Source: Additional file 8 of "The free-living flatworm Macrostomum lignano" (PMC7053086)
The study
A review presenting Macrostomum lignano, a small, transparent marine flatworm, as a laboratory animal, covering its biology, research questions and methods. The species is a simultaneous hermaphrodite that does not self-fertilize and reproduces only sexually. Adults are 1–2 mm long and about 0.3 mm wide.

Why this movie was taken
It illustrates the behavioural method, in which many pairs of worms are recorded at once by digital time-lapse video. Each of the 18 outlined, roughly round areas is a separate 4 µl drop in an observation chamber, holding one pair of worms (dark elongated bodies). The image is greyscale transmitted light, with no fluorescent marker; worm line and treatment are not stated. The clip is part of a longer recording, captured at 1 frame per second and played at 10 frames per second. The clock at top right runs from 17:45:14 to 17:47:11 (23/8/04), about 117 s. There is no scale bar.

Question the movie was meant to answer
How do the two worms in each drop behave towards each other over time, and does this differ between pairs?

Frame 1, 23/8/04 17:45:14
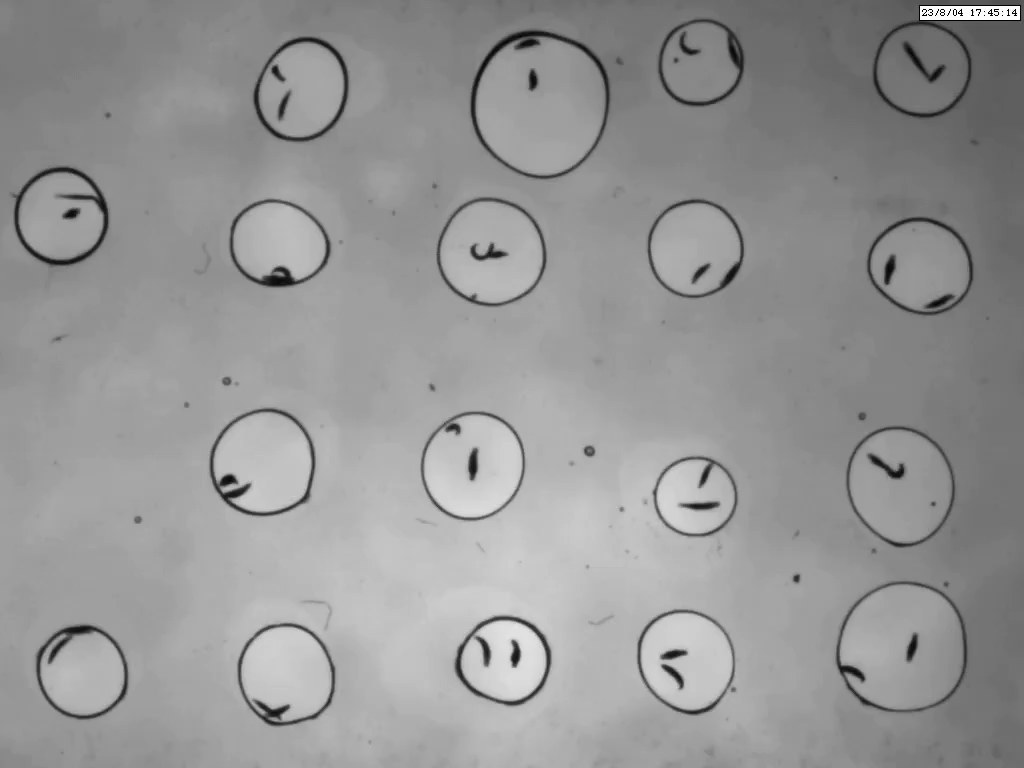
Each drop is a small social arena in which two hermaphroditic flatworms can meet, court, mate or ignore each other. Every adult *Macrostomum* carries testes and ovaries, and its tail plate bears the male stylet and adhesive glands. Other work shows that the worms glide on epidermal cilia, steer and bend with body-wall muscle, and sense a partner largely through touch and probably chemical cues. In this species copulation is typically reciprocal: partners circle, then interlock their tail plates, each inserting its stylet into the other's female antrum for some seconds. Afterwards a worm often doubles over and places its mouth on its own female opening, the "suck" behaviour, possibly removing received ejaculate. Because neither worm can self-fertilize, these encounters are the only route to offspring, and recording many pairs together shows how often they happen and how pairs vary.

At this moment the pairs are in different states. Some partners lie well apart, straight or gently curved, as in gliding, several along the drop's edge. Others touch or overlap, and in a few drops a hooked worm lies against its partner. These postures could reflect courtship, mating or ordinary turning; one frame cannot separate them, and the duration of contact will be needed.

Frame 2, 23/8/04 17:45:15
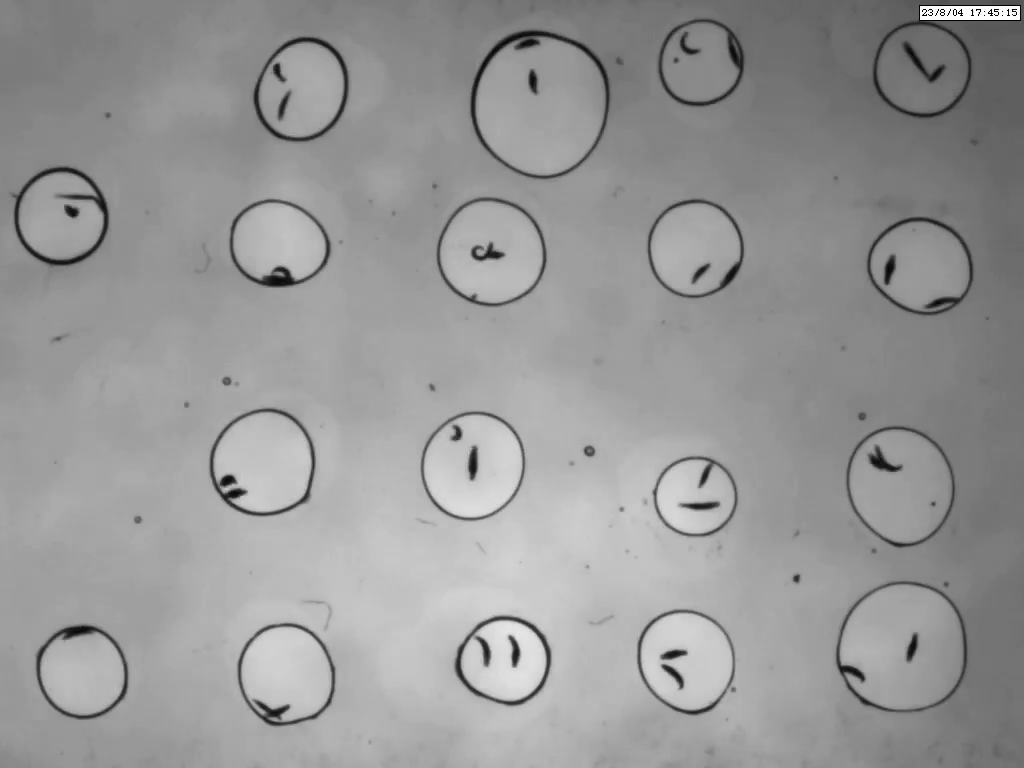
Within one second the worms show two kinds of movement: travel, probably by ciliary gliding, and fast shape change, which needs body-wall muscle. In the lower-left drop, the worm that lay just behind its partner has moved forward by a good part of its body length and now lies alongside or over it at the drop's edge. This is a new close contact, but it could be a chance meeting while both follow the margin.

In the left-hand drop of the row above, the lower worm has gone from long and curved to short and thick beside its compact partner, as expected if its longitudinal muscles contracted, perhaps in response to touch. The central second-row pair stays in contact while the hooked worm closes its curl, and the pair at the right of the third row now overlaps more closely. Muscle bending could begin courtship, but interlocked tails are not resolved. Most other pairs hardly change, so activity already differs between drops.

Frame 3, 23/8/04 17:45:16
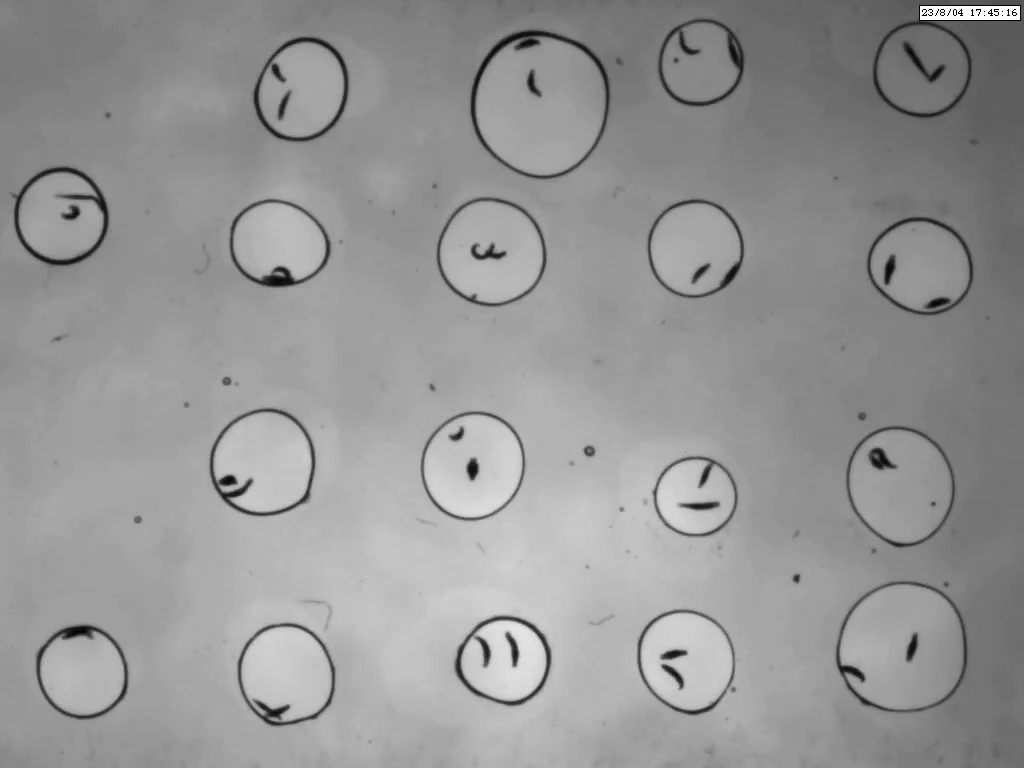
Body-wall muscle is reversibly shortening, stretching and bending the worms within a second. In the left-hand drop of the third row, the lower worm that had contracted is long and curved again beside its still compact partner. The shortening was therefore brief, as expected of longitudinal muscle relaxing while circular muscle squeezes the body out. In the drop to its right, the central worm has lost roughly a third of its length and thickened, although its partner lies clear of it. That weakens my suggestion that touch triggers these contractions; spontaneous contraction is at least as likely, perhaps during a turn or while the tail adheres.

Two pairs are now more tightly engaged. In the central second-row drop both partners are curved and joined side by side, where before only one was clearly hooked; in the right-hand third-row drop the overlapping pair has drawn into a compact coil. Mutual bending fits courtship or the start of copulation, but persistence over the next seconds must decide, because tail contact is not resolved.

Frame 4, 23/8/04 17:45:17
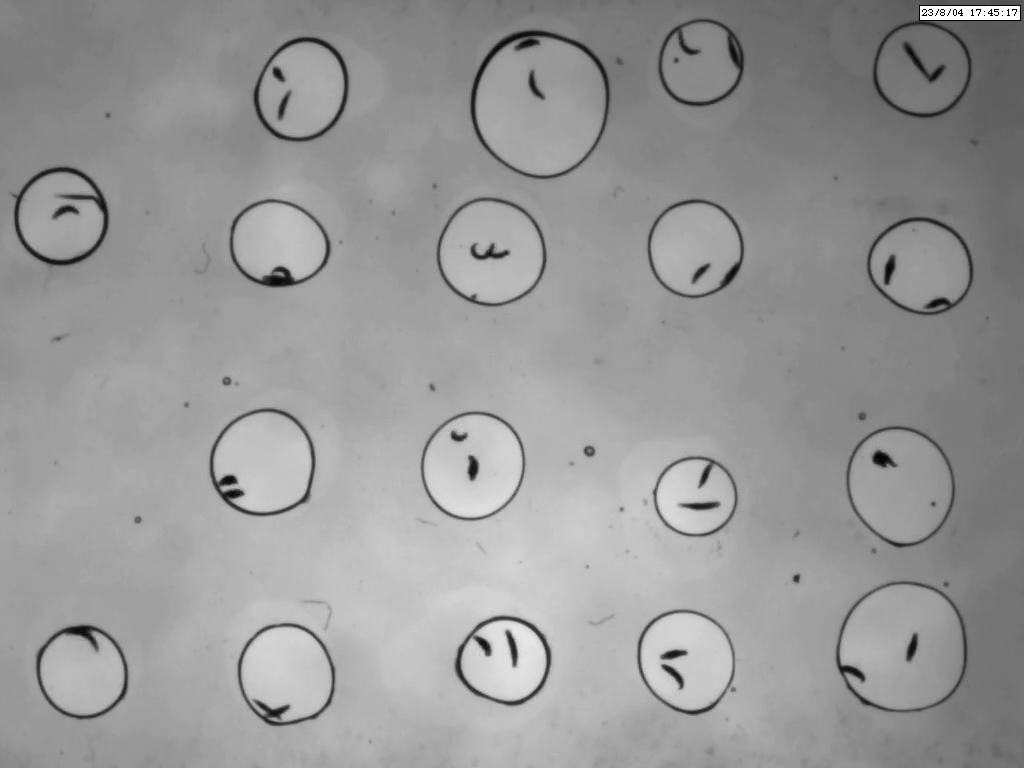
The lower worm in the left-hand third-row drop contracts again, its free end drawing back while the end at the drop's edge stays put. It has now gone long, short, long and short within three seconds, so this is repeated pumping of the body wall. Longitudinal muscle probably pulls against a tail held by its adhesive glands, although the anchored end is not identified. The partner stays compact beside it, so repeated probing of the partner is possible, but so is solitary stretching.

Contacts are diverging. In the lower-left drop one worm bends inward from the margin while still touching its partner, which favours a passing encounter over mating. The central second-row pair remains joined, but the curled partner opens into a U, so its bend is not a fixed copulatory posture. The right-hand third-row pair has packed into a dense clump, still compatible with early mating. In the far-left drop, a worm uncurls without its partner touching it, showing that curling alone is not evidence of mating.

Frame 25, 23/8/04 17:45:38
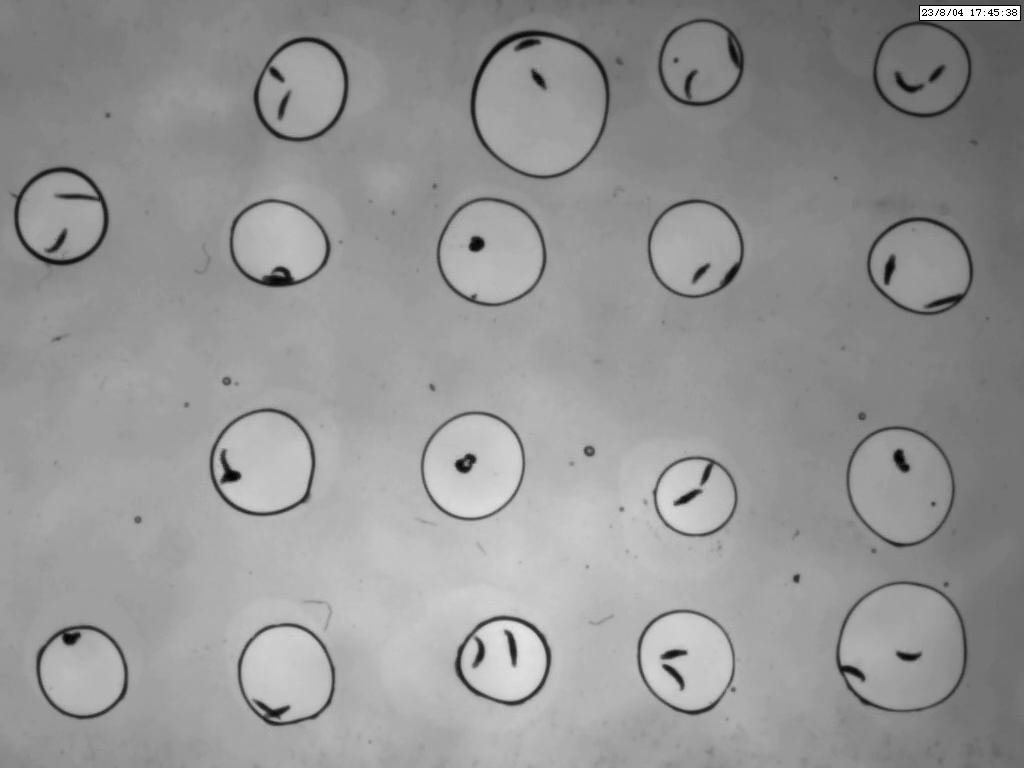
At least three pairs are now in tight mutual coils, which probably reflects courtship or copulation. In the second drop of the third row, the partners were apart and are now wound into a small ring. The ring shifts between a round and a two-lobed outline over the last few seconds, so body-wall muscle keeps both worms bent around each other while they move. That fits pre-mating circling or reeling, or interlocked tails, but stylet insertion cannot be seen. The central second-row pair has likewise closed from open curves into a compact knot held for several seconds. In the lower-left drop the earlier contact was indeed a passing one: the mobile worm left its partner by 17:45:19, made a circuit of the drop at up to about one body length per second, probably by ciliary gliding, and returned by 17:45:27. Only then did the two ball up, while the partner had stayed put at the edge, so one worm's travel brought this pair together twice.

In contrast, the hooked worm and its partner in the left second-row drop look unchanged, as do several neighbouring pairs. They are probably resting, perhaps stuck by adhesive glands, so contact alone does not identify mating. In the left third-row drop, one worm stretches along the margin while still touching its compact partner.

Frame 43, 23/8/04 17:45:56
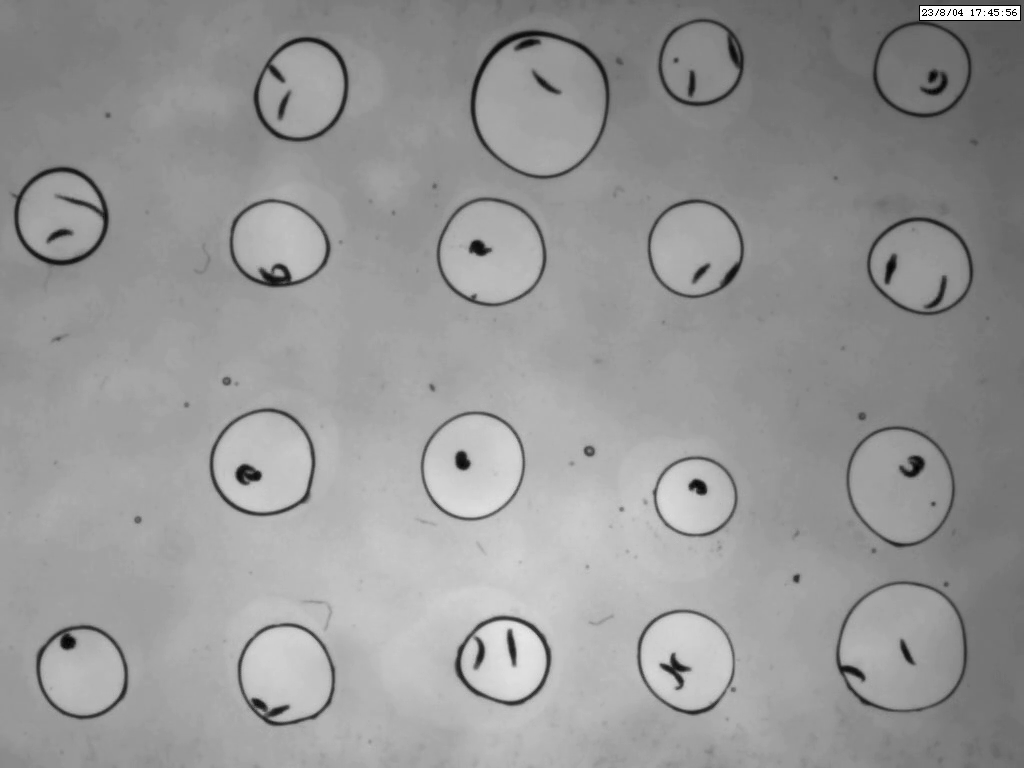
More pairs have moved from proximity into close interaction, probably courtship or copulation. In the third drop of the third row, partners that lay end to end have wound together since 17:45:46, but their outline changes every second, as in reeling rather than a fixed lock. In the top-right drop one worm curls around a short partner that stays still, so the approach is one-sided. The left third-row pair has gone from one worm stretching beside a compact partner to a mutual coil. In the fourth bottom-row drop, one worm has bent down onto its partner and the two touch at mid-body with their ends splayed, more like early contact than a locked posture.

The central second-row and second third-row pairs have stayed coiled throughout these 18 s, which favours mating activity over chance collision. The lower-left pair reeled until 17:45:50 and has since been a nearly motionless disc for 6 s. In other filmed drops, *M. lignano* pairs were scored as copulating when tightly interlinked for at least 5 s [PMC7393371], so this is the best copulation candidate so far, although tail contact is not resolved. The right third-row pair has loosened into nested curves. The left second-row pair, motionless until about 17:45:42, has begun to change its curl, so rest can give way to activity without the partners separating. Several other pairs barely move, so mating activity clearly differs between drops.

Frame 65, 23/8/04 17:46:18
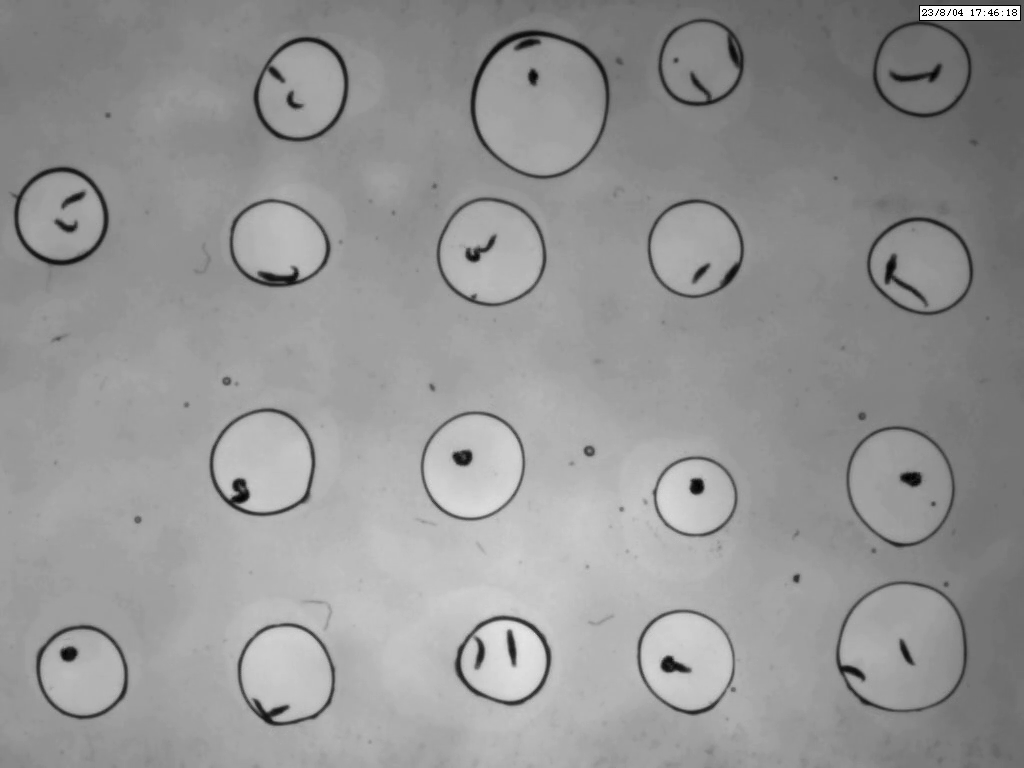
Pairs are now leaving close interaction as well as entering it, so these encounters are bouts with a beginning and an end. The left third-row pair shows a whole bout: its coil settles into a motionless disc from 17:46:00 to 17:46:11, long enough to count as a copulation by the 5 s rule, then opens within a few seconds into two separately curled bodies that still touch. The change from shifting coil to still disc is what would be expected if reeling gave way to interlocked tails, but stylets are not resolved. The lower-left disc likewise loosens after 17:46:03, stays in contact and is compact again now. The third third-row pair has stopped changing shape since about 17:46:12, whereas its neighbour to the left opens briefly and re-coils, still shifting.

In the far-left drop, partners in contact for several seconds are tightly wound for only about two, then separate by 17:46:17, too briefly for a scored copulation. One worm remains bent into a U, but the solitary worm curling in the top-left drop shows that bending is not specific to mating. The central second-row knot has opened into one curled and one extended worm still touching, and the top-right pair has also straightened. The splayed pair in the bottom row has tightened into a coil with one end free, supporting my early-contact reading. In the rightmost second-row drop, one worm has reached its partner. Three other pairs hardly change, so pairs differ in timing as well as activity.

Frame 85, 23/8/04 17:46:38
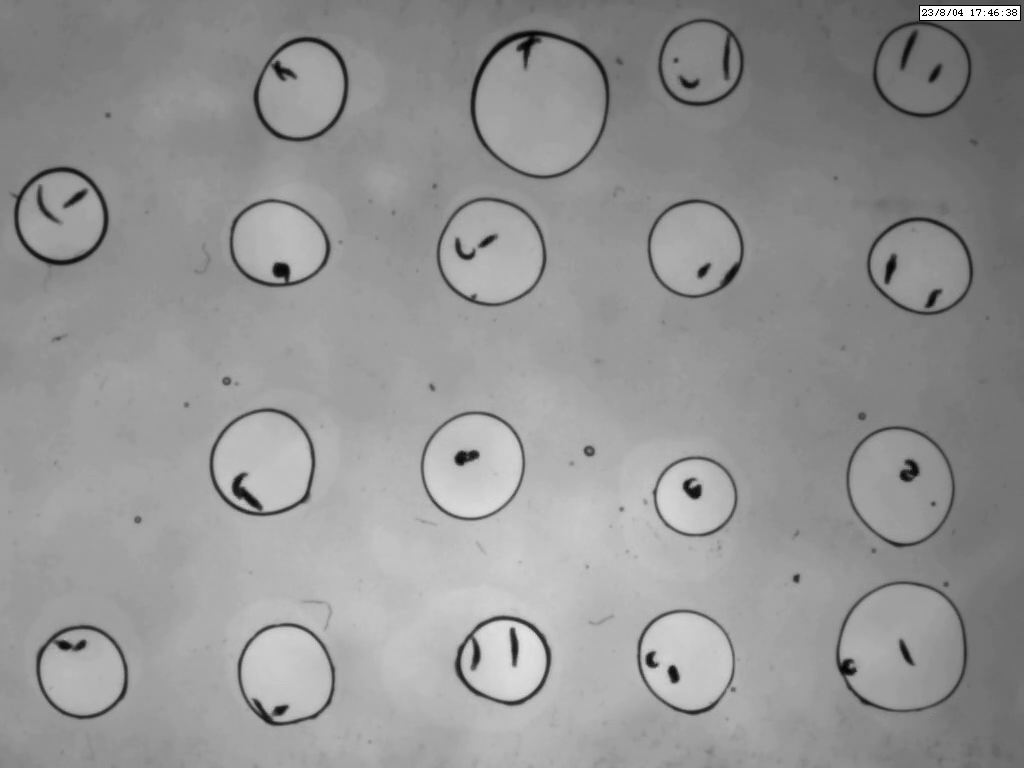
Several bouts have now ended while others begin, so pairs cycle between contact and separation on their own schedules. The lower-left pair held a second still disc until about 17:46:27 and has come out of it into two short worms lying end to end; the fourth bottom-row pair has parted completely. The third third-row pair loosens from its compact knot at about 17:46:27, and from 17:46:30 to 17:46:35 each partner lies as its own small ball beside the other. The second third-row pair, after a motionless disc of about 7 s, splits at 17:46:35 into two small folded bodies that still touch. Each worm therefore folds on itself directly as the joint posture ends. Mated *M. lignano* usually suck almost immediately after copulation [PMC7393371], so these paired folds are good suck candidates, although the mouths are not resolved. The right third-row pair, in contrast, stays entwined and keeps shifting, as in reeling.

The hooked pair in the left second-row drop has wound up and been a motionless ball for about 11 s, probably a copulation. In the fourth bottom-row drop a parted worm repeatedly folds into a C, but a worm at the margin of the lower-right drop folds just as tightly with its partner well away, so folding alone may be turning or body-wall flexing. The right second-row pair touched for about 14 s and parted, showing that contact need not lead to coiling. The first two top-row pairs have come into contact, each because one worm moved to its still partner, while the middle bottom-row partners stay apart.

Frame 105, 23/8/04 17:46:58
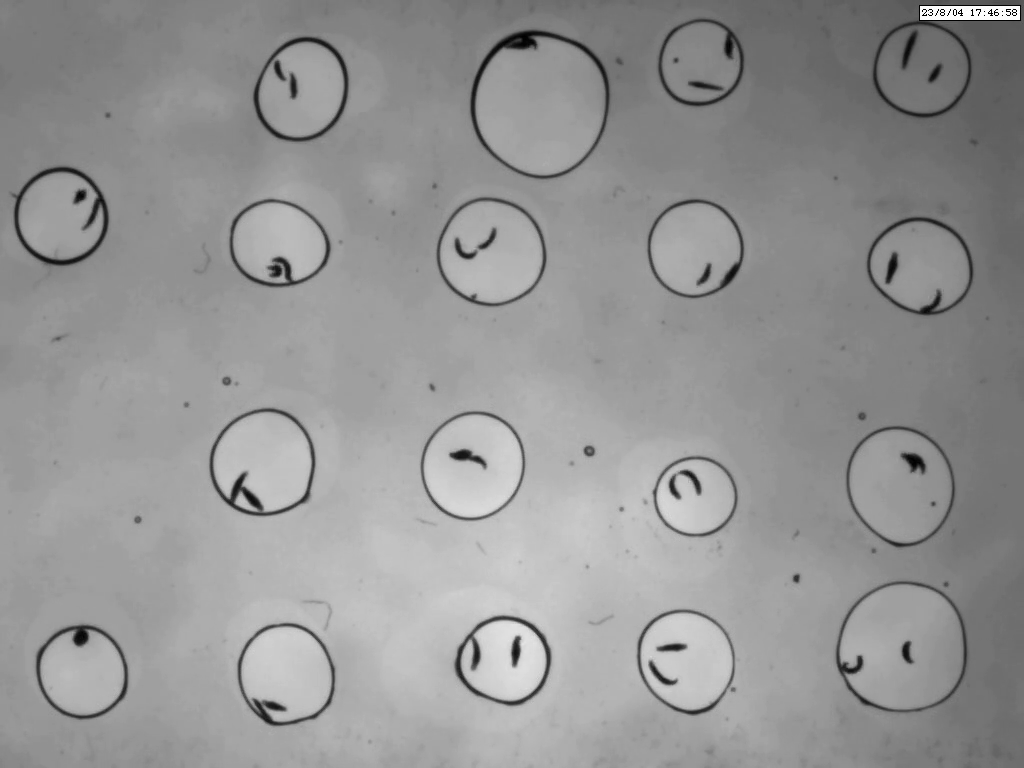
Most of the tight coils have now loosened, so this interval is dominated by pairs disengaging. The left second-row pair gives the clearest sequence: its motionless ball, held for about 20 s, breaks up after 17:46:47, and from 17:46:50 to 17:46:55 each partner is rolled into its own small ball or ring beside the other. The worms then uncurl, still close together. A still joint posture followed directly by folding of both partners fits copulation and then sucking by each, although neither tail contact nor the mouths are resolved. The third pair of the third row opens from a packed coil to two facing arcs, while its neighbours to either side open into splayed or extended bodies that still touch. In the left third-row drop the partners have straightened and stopped moving, still in contact, since about 17:46:46. The top-left pair has parted. In contrast, the lower-left pair has balled up again, which strengthens the case for repeated mating bouts.

In the fourth bottom-row drop, one separated worm is folded into a closed ring, then unrolls to a gentle curve within three seconds while its partner stays straight. The ring lasts only about a second, against about five for a suck in close-up film of this species, and comes almost half a minute after the pair parted, so it is a weak suck candidate. The lower-right margin worm also tightens and reopens without its partner nearby, so folding alone remains ambiguous. The top-right pair hardly changes.

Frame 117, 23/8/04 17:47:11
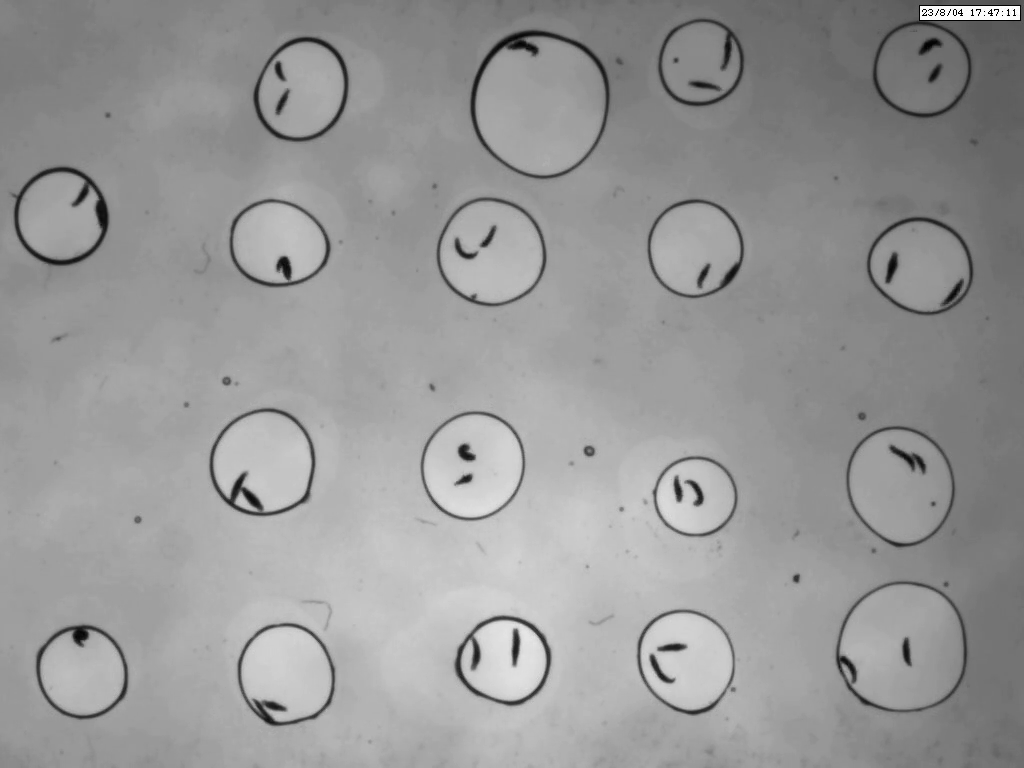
Pairs continue to disengage, but the cycle has not stopped in every drop. The second pair of the third row, still joined at 17:47:03, has separated by 17:47:04. One partner then stretches and, about five seconds after release, folds into a tight curl. This could be a suck, but the pair's compact posture ended half a minute earlier and only loose contact followed, so it is a weaker candidate than folds made directly on leaving a still coil; its mouth is unresolved. The lower-right margin worm straightens and folds again with its partner far away, so folding alone still proves nothing.

The next two pairs in that row remain close but uncoiled, each worm bending separately, while the left third-row partners stay in contact without moving at all. The left second-row pair re-engages: one worm loops over its curled partner and the joint outline changes every second, more like courtship reeling than a lock. The lower-left pair, in contrast, has been a nearly still compact ball for about 13 s, again long enough for copulation. In the right second-row drop one worm moves along the edge, probably gliding on its cilia, while its partner stays put. Several separated pairs hardly change. Over these two minutes, pairs therefore differ in how often they engage, for how long and when.

